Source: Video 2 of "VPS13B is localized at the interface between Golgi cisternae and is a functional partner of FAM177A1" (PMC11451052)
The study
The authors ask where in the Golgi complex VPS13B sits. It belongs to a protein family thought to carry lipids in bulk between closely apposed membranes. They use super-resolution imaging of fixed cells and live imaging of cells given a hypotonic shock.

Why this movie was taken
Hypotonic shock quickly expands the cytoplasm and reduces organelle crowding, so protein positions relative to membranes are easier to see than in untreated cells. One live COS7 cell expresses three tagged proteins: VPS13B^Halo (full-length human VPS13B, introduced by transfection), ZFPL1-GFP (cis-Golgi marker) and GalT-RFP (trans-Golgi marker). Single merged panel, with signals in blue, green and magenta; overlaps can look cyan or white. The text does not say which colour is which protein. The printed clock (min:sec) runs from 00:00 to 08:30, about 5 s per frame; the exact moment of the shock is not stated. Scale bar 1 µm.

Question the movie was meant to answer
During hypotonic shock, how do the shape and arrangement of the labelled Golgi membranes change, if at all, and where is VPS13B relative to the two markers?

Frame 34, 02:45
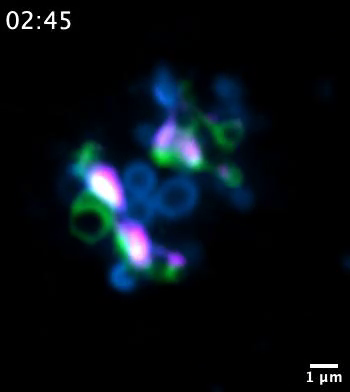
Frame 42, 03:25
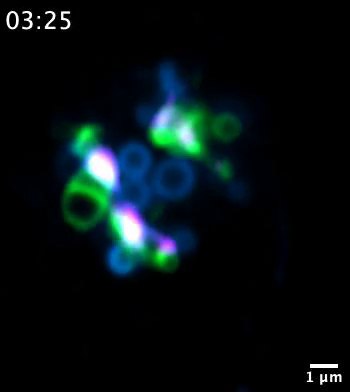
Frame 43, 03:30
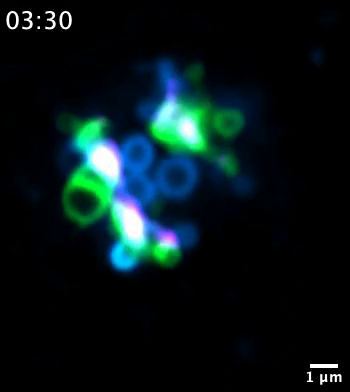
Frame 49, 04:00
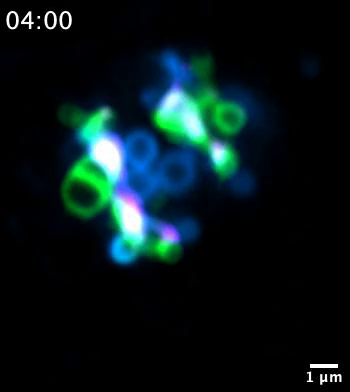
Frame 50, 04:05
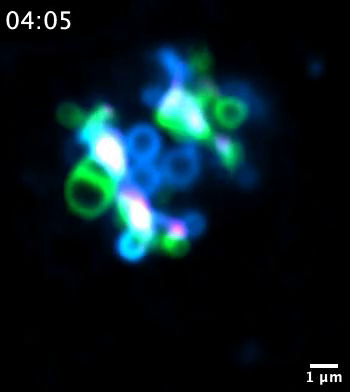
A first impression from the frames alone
The third protein (probably VPS13B) is missing from like-with-like contacts and kept at contacts between the two marker membranes. Seen: the sharp partition between the two outer-flank lumens, made of outer-ring protein, shows no visible third protein for about 5 min. The inner rings press together into a cluster and their contacts also lack it. It stays concentrated in the lower-arm patches and at the lower tip, where different marker membranes meet. The movie therefore contains its own comparison: close apposition alone does not predict the signal. Inference: if the third protein is VPS13B, it may recognise a cis-trans pairing, or an adaptor found only there, rather than any tight membrane gap. The proteins are not assigned in the display, and a weak signal could be hidden by the display range.

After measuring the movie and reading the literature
VPS13B absent where like Golgi vacuoles touch
In one swollen cell the lipid-transport protein VPS13B sits in a few patches near where early and late Golgi membranes meet and was not detected at the three measured contacts between vacuoles of the same kind, but free vacuole wall was just as dark, so the movie does not show that VPS13B recognises the pairing.

The test that would decide the reader's idea cannot be run: no contact between like vacuoles here is made by membrane that carries VPS13B. What follows is one cell.

After hypotonic shock the Golgi of this COS7 cell opens into green-walled vacuoles outside, blue-walled vacuoles inside, and bright magenta patches between. Green is cis ZFPL1, blue trans GalT, magenta VPS13B, as the reader guessed.

The observation holds at 3 of 3 like-with-like contacts measured. At the partition between two cis lumens (5 of 5 frames) green is 188-219 of 255 and red 1.3-2.1, compression noise at high gain. At two trans-trans contacts (6 of 6 frames) red is 0-2.3. The tip reaches 153-248 and the patches clip. The partition was measurable only from 04:05, so that negative lasts about 4.4 min. Channels jump independently, and an eight-fold red step at 02:10 revealed structures hidden before; weak signal may still be hidden.

The inference does not follow. Free cis wall is as dark as the partition: if VPS13B is not on these membranes, their contacts must be dark whatever VPS13B recognises. Nor does mixing suffice: 4% of two-marker pixels lack magenta at 02:45, but 26-31% in the three later frames, including the cyan lower ring; and 10-31% of magenta pixels lie outside two-marker pixels (approximate because of blur and saturation). The patches could be contacts, a medial domain or residual stack, and their narrow axis, about 0.4 µm, does not decide. In knockout cells the two vacuole sets still adhere.

Still images are mixed. In Fig. S1F two touching trans vacuoles have VPS13B elsewhere. In Fig. S1E, top, the patch lies where GalT-positive profiles and a ManII ring meet, which leaves a trans-trans contribution open. Neither was measured.

Most of this is in print. The text places VPS13B at the interface of the two vacuole sets and the Discussion says 'selectively'. The authors told a reviewer it accumulates at contacts between Golgi elements 'with different properties'; that reviewer had disputed the enrichment. I did not find the like-with-like negative stated, though Fig. 1I displays it.

Verdict: a real negative, visible in a published panel, that modestly sharpens a reported result. Its cause is untested. It needs raw z-stacks, cis, medial and trans markers together, endogenous expression and several cells.

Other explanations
1. Single-membrane domain (about 35%): VPS13B sits on one domain, perhaps medial or Rab6-bearing, that lies between the vacuole sets. For: a reviewer suggested a medial cisterna and the authors found it conceivable in intact cells; free cis and trans walls are dark. Against: nothing direct. Untested: no medial marker in this movie.

2. Unswollen or tubulovesicular remnant (about 25%): the patches are residual stack and overlap is not contact. For: both markers brightest there; the reviewer's 'pools of tubulovesicular elements'. Against: narrow short axis, not decisive; the tip spot lies between a green and a blue vacuole.

3. Display floor (about 10% as full explanation). For: the frame-27 step revealed hidden structures. Against: the negative is measured after it. Weak signal remains possible.

4. The 'partition' is a septum in one compartment, or a projection. For: single plane. Against: its green is 2.6-4.7 times the far wall, but this is uneven and not calibrated. Not excluded.

5. Overexpression or coalescence. VPS13B was transfected and the text says contacts can coalesce under shock. Not excluded.

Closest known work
PMC11451052 (source, opened): nearest. Same cell and patches; selective accumulation at contacts between unlike vacuoles is stated. Left as new: only the explicit like-with-like negative, already visible in Fig. 1I, and its measurement.

PMC10769246 (preprint, passages opened): 'VPS13B selectively localized at the interface of the two types of vacuoles'; same remainder.

PMC6733880 (title and opening only): hypotonic swelling to resolve organelle positions, including Golgi; a method precedent.

PMC12081312 (title and opening only): VPS13C recruited to damaged lysosomes via Rab7; identity-dependent recruitment in another paralogue and organelle.

PMC11557495 (spotlight on the source): tried, not available.

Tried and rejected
Codec or chroma bleed as source of the negative: rejected, since magenta spots survive beside strong green. VPS13B 'appearing' at 02:10 as biology: rejected, a single-channel step. Thick-clump test by width: not decisive. Two-marker pixel map: counts approximate because blue and green saturate and mix, so it weakens the pairing rule but does not refute it. Not run: formal drift and focus test (contacts were re-located by hand), intensity per contact length, raw black level. Searches on Golgi swelling, like-with-like VPS13 contacts, Rab6, hypotonic VPS13 and Golgi ribbon gave no measurement of VPS13B at like-with-like Golgi contacts in the titles and openings returned.

